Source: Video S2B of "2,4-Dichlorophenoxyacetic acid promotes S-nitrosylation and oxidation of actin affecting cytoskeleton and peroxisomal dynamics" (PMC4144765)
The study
The authors spray 3-week-old Arabidopsis plants with the auxin herbicide 2,4-D (23 mM in 1% DMSO) and examine reactive oxygen species, nitric oxide, the actin cytoskeleton and organelles in the leaves. Control plants are sprayed with DMSO only.

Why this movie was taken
To film two kinds of organelle together in leaf epidermal cells of a double marker line (px-ck x mt-yk). CFP marks peroxisomes and YFP marks mitochondria; the blue and yellow display colours presumably correspond to CFP and YFP. If this is S2B, the plant was treated with 2,4-D, probably for 72 h. Single confocal panel, 30 frames, 1024 x 1024 pixels. The methods mention five frames per second for peroxisome movies, but it is unclear whether this is acquisition or playback speed. No clock or scale bar.

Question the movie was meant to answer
How do peroxisomes and mitochondria behave over time in these epidermal cells, and do the two kinds of organelle behave alike?

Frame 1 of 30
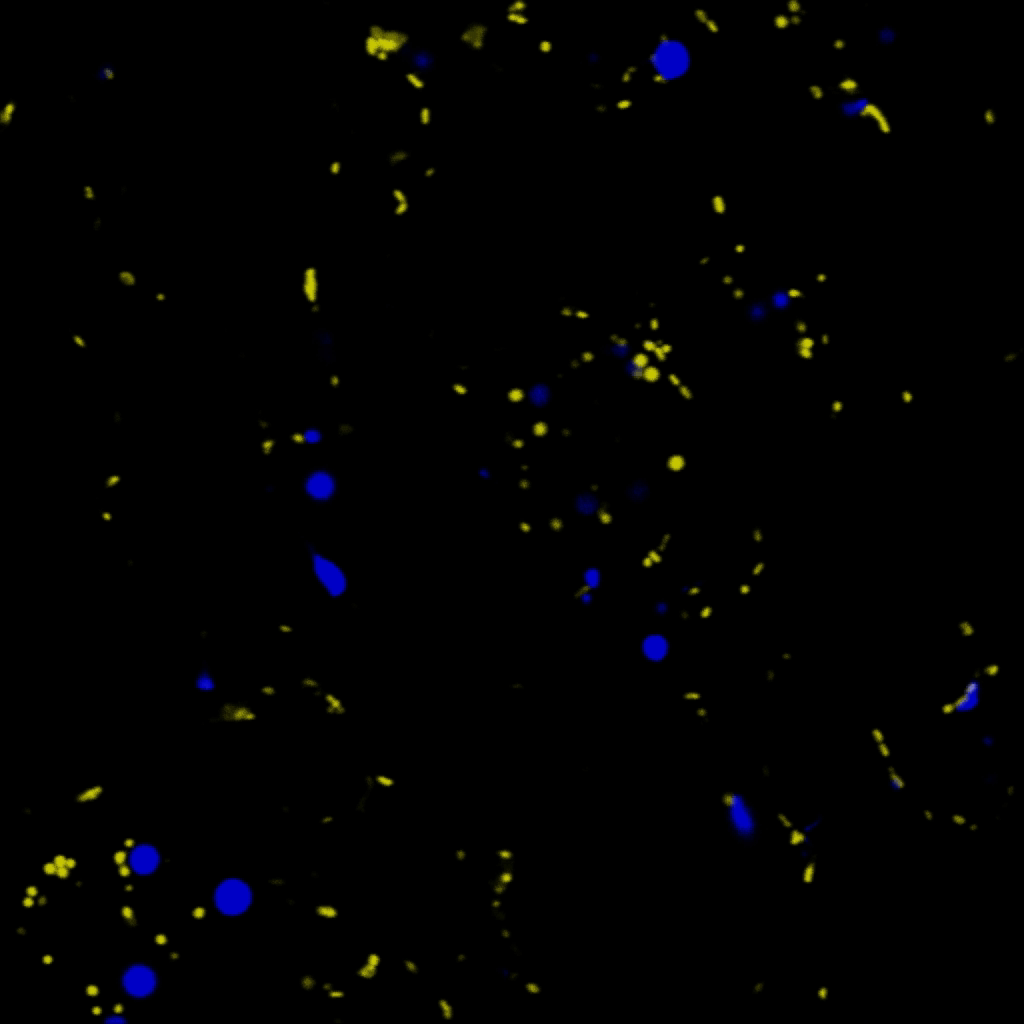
These leaf epidermal cells confine their organelles to a thin layer of cytoplasm and strands around a large central vacuole, which probably accounts for much of the unlabelled space. CFP reports peroxisomes, which oxidise fatty acids and make and destroy hydrogen peroxide; YFP reports mitochondria, which respire and, in photosynthetic tissue, share the photorespiratory pathway with peroxisomes. In plant cells generally, myosin XI motors carry both organelles along actin, alternating fast runs with pauses. Excess 2,4-D overdrives auxin signalling and raises reactive oxygen species, which could damage that actin. The movie asks whether the two organelles still travel, and whether they travel alike.

At this moment the peroxisomes number only about 25 and vary widely: about a third are large, mostly round bodies, the rest much smaller. Several are drawn into teardrops or ovals, perhaps pulled along a track or squeezed in narrow cytoplasm. A few very thin CFP tubules are also present, some lying free and one faint stub rising from the teardrop's tip, so some peroxisomal membrane is already extended. The mitochondria, over a hundred, are small spheres and short rods, some clumped and some in curved files that probably follow cytoplasmic strands or cell edges. Several touch or lie beside peroxisomes, though proximity alone does not show exchange. A few rounder, larger mitochondria could be swollen, but I cannot call this herbicide damage. Motility cannot be judged from one frame.

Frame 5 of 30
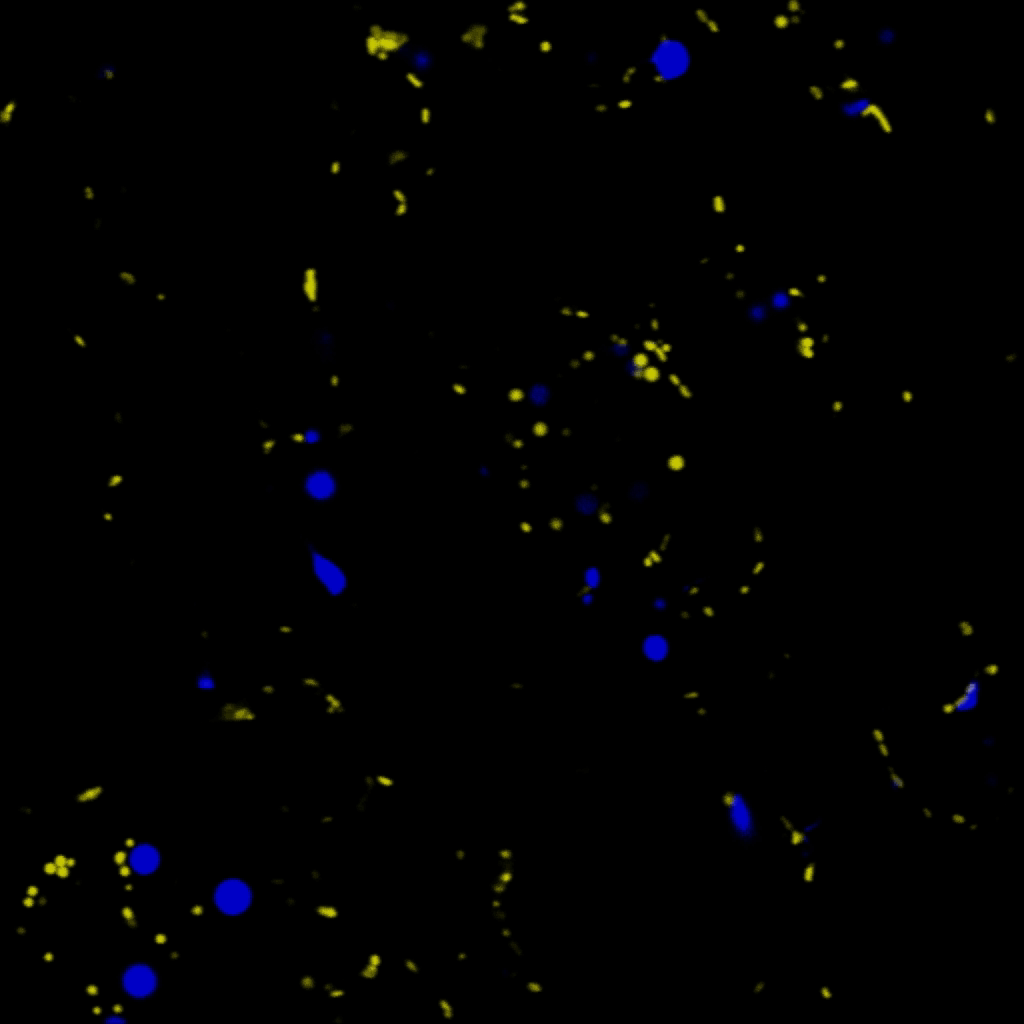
Neither organelle makes a long-distance run over this interval. The peroxisomes, large and small, and the clumped and filed mitochondria keep almost the same places and neighbours, so the two kinds behave alike so far. What remains is local: a small peroxisome and a mitochondrion near one large round peroxisome each shift by less than their own size, a mitochondrion along one cell edge starts to creep sideways by a fraction of its length, and a few organelles brighten or dim slightly, probably by moving in depth. That fits jostling or slow drift in the cytoplasm rather than myosin-driven travel.

In healthy Arabidopsis epidermis, peroxisomes and mitochondria average about 0.8 micrometres per second and the fastest reach several (PMC13012880). In the study's other movie of the same two markers, most mitochondria leave their own outline from one frame to the next, so if both were filmed at the same rate the interval is long enough to show runs. The stillness therefore suggests weakened actin–myosin transport, as herbicide treatment might cause, though neither file is labelled and a collective pause remains possible. The teardrop peroxisome also holds its position and tapered shape, which favours confinement or tethering over being towed along a track.

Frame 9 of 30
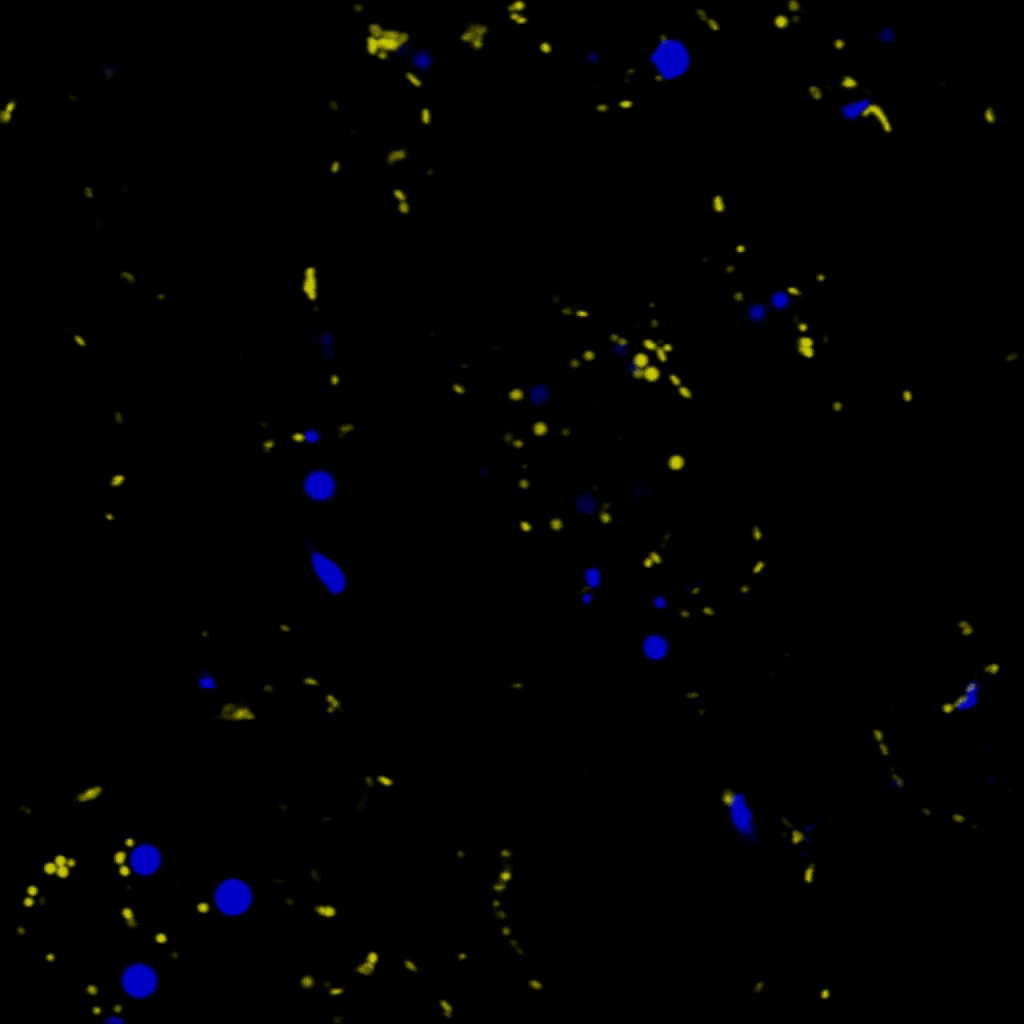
Both organelle populations stay parked, and only slow local drift continues. The clearest mover is a small mitochondrion in the cell corner with the large round peroxisomes: it edges toward the nearest one by less than its own width, without reaching it, while the peroxisome stays put. The approach is gradual, with no sudden start or stop, so cytoplasmic drift explains it better than a myosin run, though a slow pull along actin cannot be excluded. A dim peroxisome in the file above the teardrop becomes about four times stronger in place and looks more elongated, probably as it shifts into the optical section; a few others brighten less.

The large peroxisome near the upper cell edge now shows a very faint thread leaving a small pointed shoulder. It could be a peroxule, a thin membrane extension, or a pre-existing one coming into focus.

The peroxisome–mitochondrion pairs hold together, including the curved mitochondrion against an elongated peroxisome. Physical tethering could do this, but so could both partners simply being immobile. Because large peroxisomes and tiny mitochondria are equally still, size-related drag alone is an unlikely cause; a shared loss or pause of actin-based transport fits better. Without confirmed treatment or frame interval, that remains a guess.

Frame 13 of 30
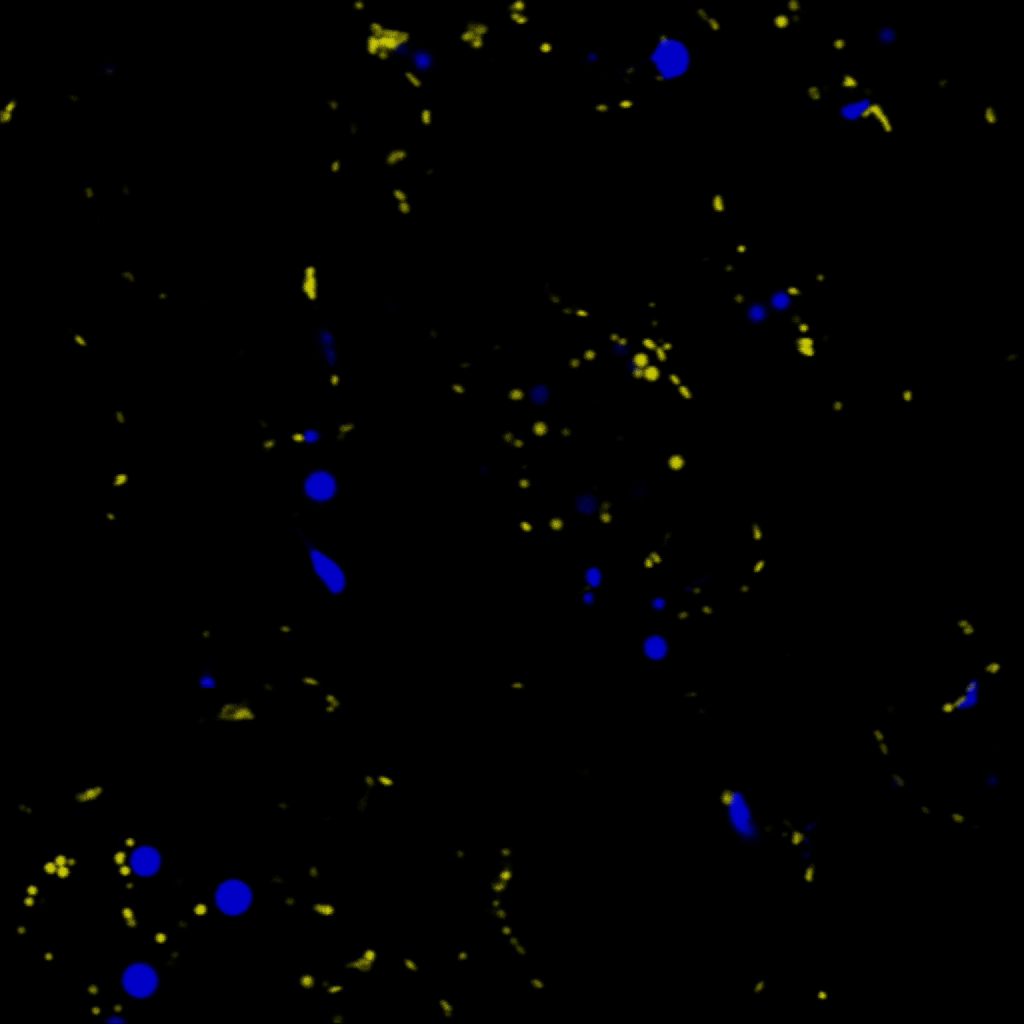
Both organelle populations remain confined, but thin membrane shapes begin to change. The large peroxisome near the upper cell edge shows its faint thread reaching farther, in a curve that heads toward a small, dim peroxisome. The teardrop peroxisome's stub also reads as a slightly longer, very faint thread from its tapered end. Both may be peroxules, which in other studies extend within seconds under oxidative stress (PMC4740372). The small peroxisome brightens over the same frames, however, so a shift in depth may be revealing membrane that was already there. The dim elongated peroxisome now reads as two lobes, which could be a constriction or two overlapping bodies.

The mitochondrion beside the large round peroxisome shifts slightly away from it, by less than its own width. Reversing course makes a sustained pull along actin less likely, and thermal or cytoplasmic jostling more so. Near the lower cell edge, a mitochondrion with a bright round end begins to push out a dimmer arm sideways, either by changing shape or because a second mitochondrion slides out from beneath it. The curved mitochondrion bends slightly while keeping its peroxisome partner. The cytoplasm thus still allows local movement although no organelle travels far.

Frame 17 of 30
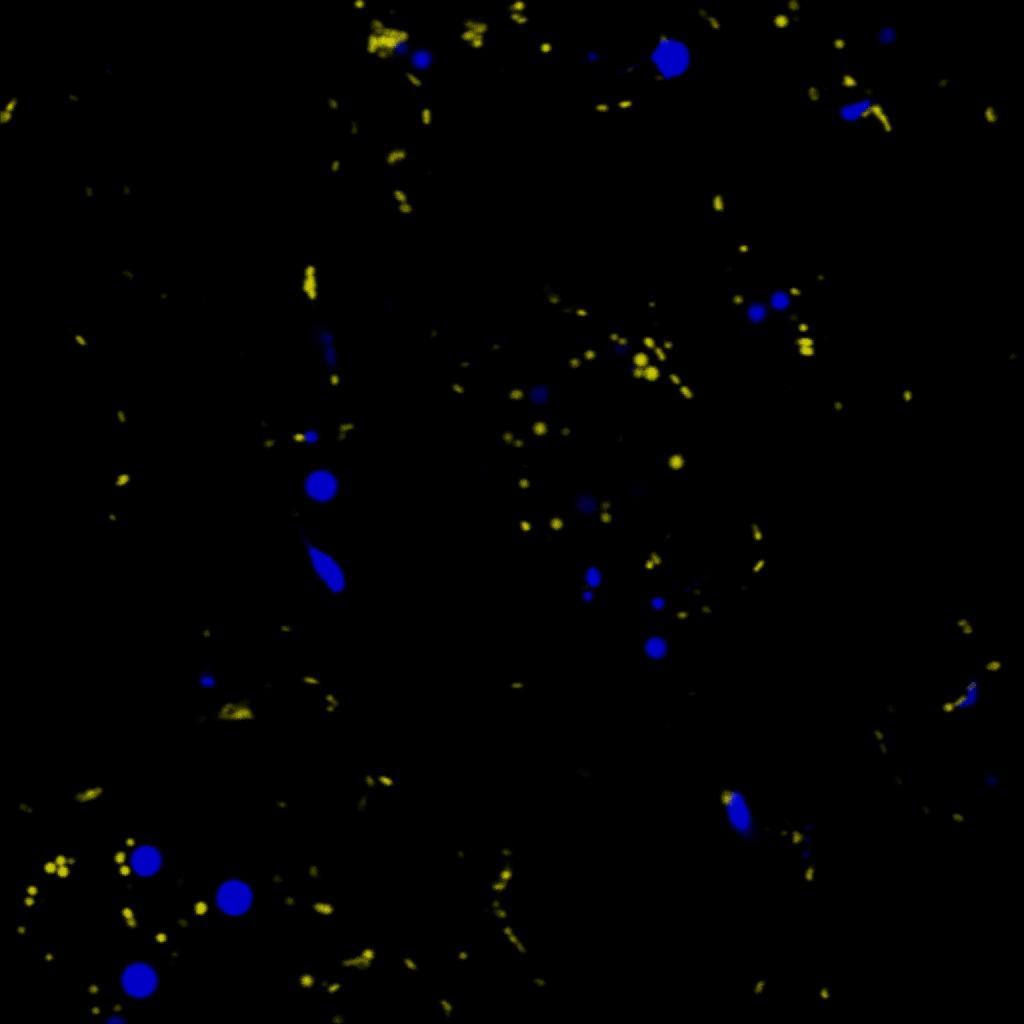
The peroxisomes still do not travel, but their thin extensions become more evident. The teardrop peroxisome's tapered end reaches slightly farther from its body, with the faint thread a little clearer, while its blunt end barely shifts. The thread from the large peroxisome near the upper cell edge strengthens to more than twice its earlier signal and now curves most of the way to the small, dim peroxisome. The free CFP thread beside the central group, present since the start, stays about the same length and is easier to see as a mitochondrion lying against it dims. The first two could be peroxules, possibly drawn out along actin or ER, so slow local pulling may persist without long-range transport. Slight tilting into the optical section could also reveal threads already there, so growth is not proven.

The mitochondria remain equally confined. In one curved file, separate small mitochondria now look like a continuous rod; end-to-end alignment could explain this as well as fusion. The dimmer arm of the mitochondrion near the lower cell edge lengthens further while its bright end stays nearby. Both organelles therefore lack long runs, but only the peroxisomes show threads this thin.

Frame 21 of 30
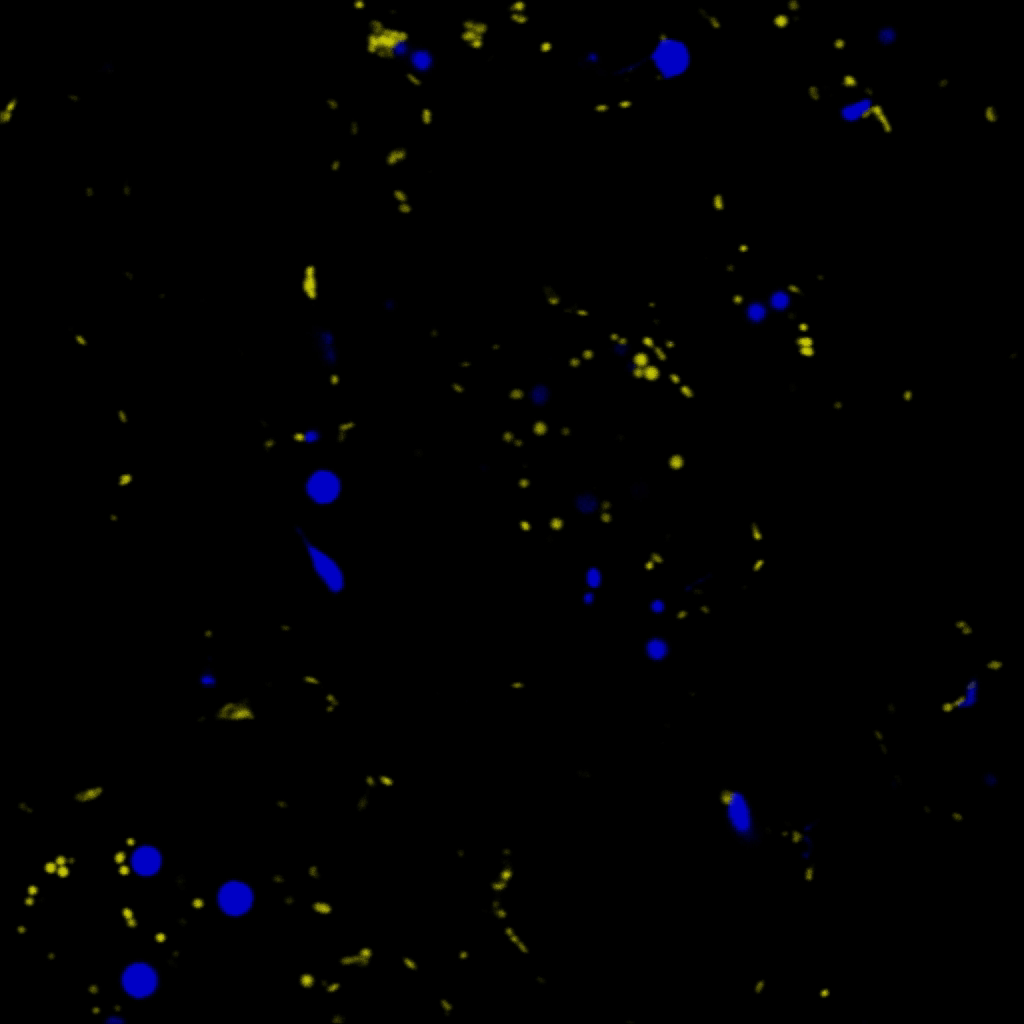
The organelles stay parked, while the peroxisome membranes keep changing slowly. The teardrop peroxisome's thread is still there and slightly clearer, reaching a little farther and ending in a faint bead, while its body narrows slightly. A thread that persists on the same pole makes a peroxule more likely than out-of-focus blur. Slow pulling through a contact with actin or ER could draw it out, but a change in focal depth could still contribute.

The thread from the large peroxisome near the upper cell edge also strengthens and holds its curved course, so two peroxisomes now carry persistent extensions. The free thread in the central group persists with little change. The dim, elongated peroxisome keeps the two lobes it has shown since around frame 13 without pinching further; this could be a stable constriction or two overlapping organelles, and I would not call it division.

The mitochondrion beside the large round peroxisome drifts farther away and dims, by moving in depth or by bleaching, since YFP is falling overall while total CFP is not. The mitochondrion near the lower cell edge keeps its drawn-out arm. Neither kind makes a run, so both still appear to lack sustained transport.

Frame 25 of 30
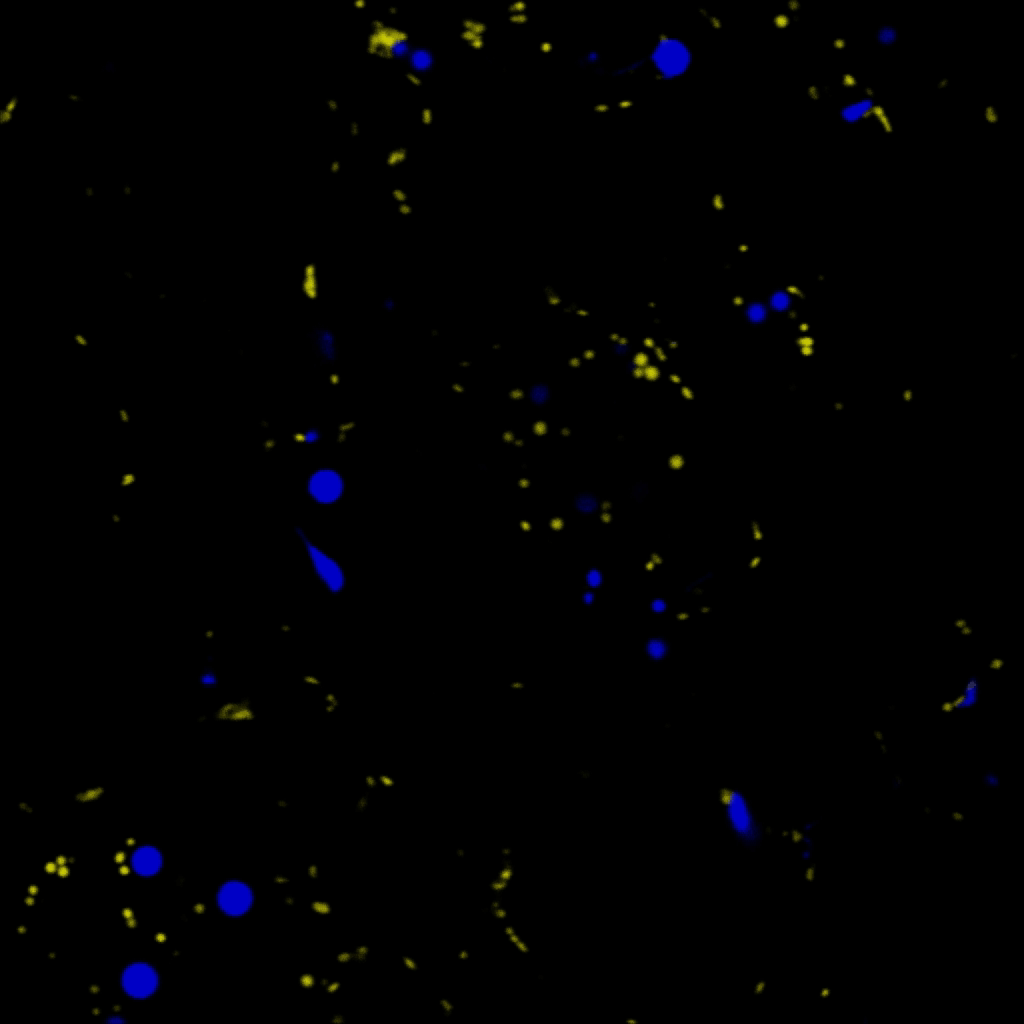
Both organelle populations remain parked, and the peroxisome shape changes that looked most suggestive do not progress. The dim two-lobed peroxisome looks more like one elongated body again, so its lobes were probably a passing change in shape or depth rather than an early division. The free thread in the central group fades, while the teardrop peroxisome keeps its thread without clear lengthening. If this is a peroxule, it is now holding rather than being drawn out. The upper peroxisome keeps its thread as well.

The mitochondrion near the lower cell edge changes most. Its sideways arm, drawn out gradually over the preceding frames, now appears as a separate body, with only a dim trace between it and the fading original end. Stretching followed by parting would fit fission, but a second mitochondrion sliding out from beneath the first, as both shift in depth, would look the same.

Several mitochondria along one cell edge continue a slow, one-way creep, here by a fraction of their length, and the large round peroxisome above the teardrop shifts slightly the same way. Organelles elsewhere hold still, so slow flow or local deformation of the cytoplasm fits better than separate myosin-driven runs.

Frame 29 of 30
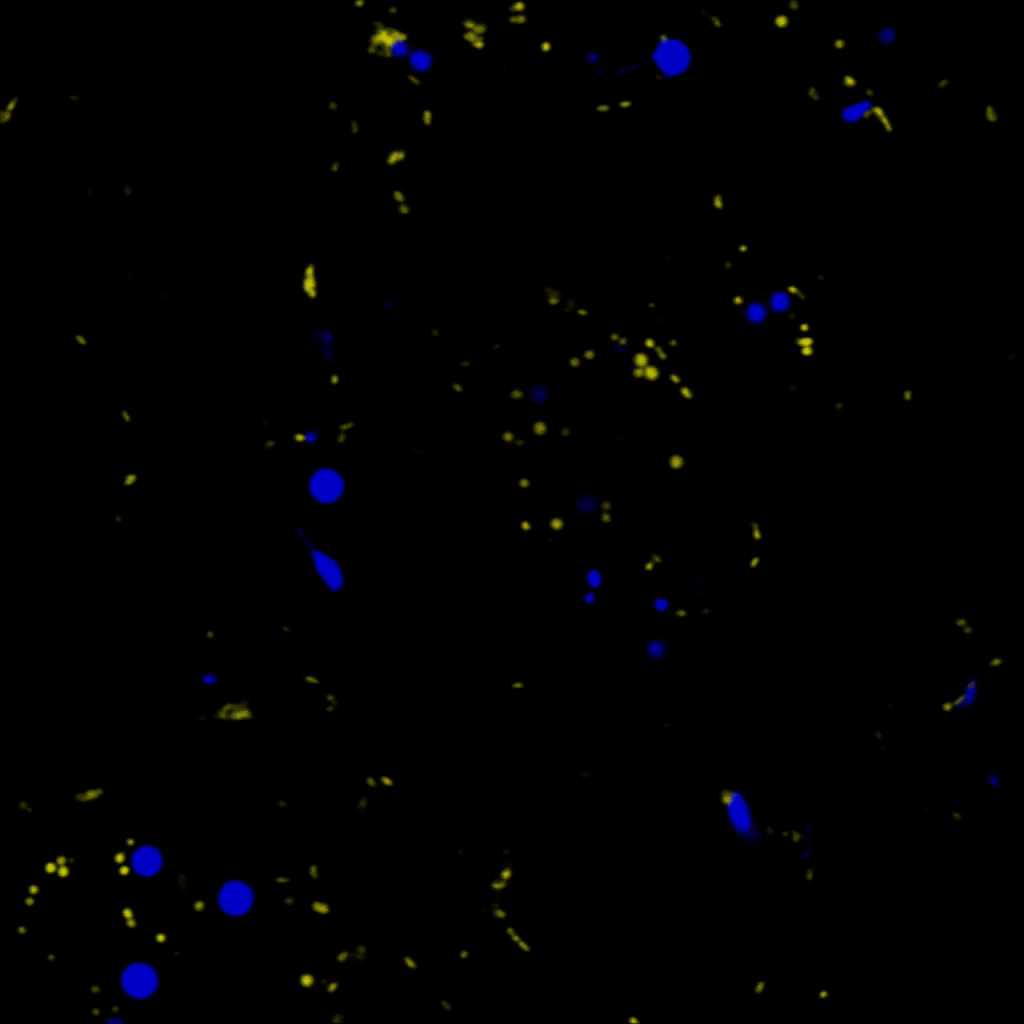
The teardrop peroxisome is still changing shape while staying in place: its body draws in at the shoulder, leaving the faint thread more sharply set off from it. That suits a peroxule better than a merely tapered body, as if the thread were held at its far end while membrane or matrix flows back into the body. The thread beside the large peroxisome near the upper cell edge also becomes clearer along its curve, though a change in depth could contribute. The dim elongated peroxisome shows at most a faint hint of two lobes, so its shape fluctuates rather than progressing toward division.

A small central peroxisome and a neighbouring mitochondrion edge closer by less than their width, and mitochondria along one cell edge keep creeping slightly together. The two mitochondrial bodies near the lower cell edge stay apart. Neither kind makes a long run. Both thus behave alike in transport, while visible threads are confined to peroxisomes. Shared loss of actin–myosin transport, consistent with 2,4-D, is my best guess, but treatment and frame interval are not confirmed.

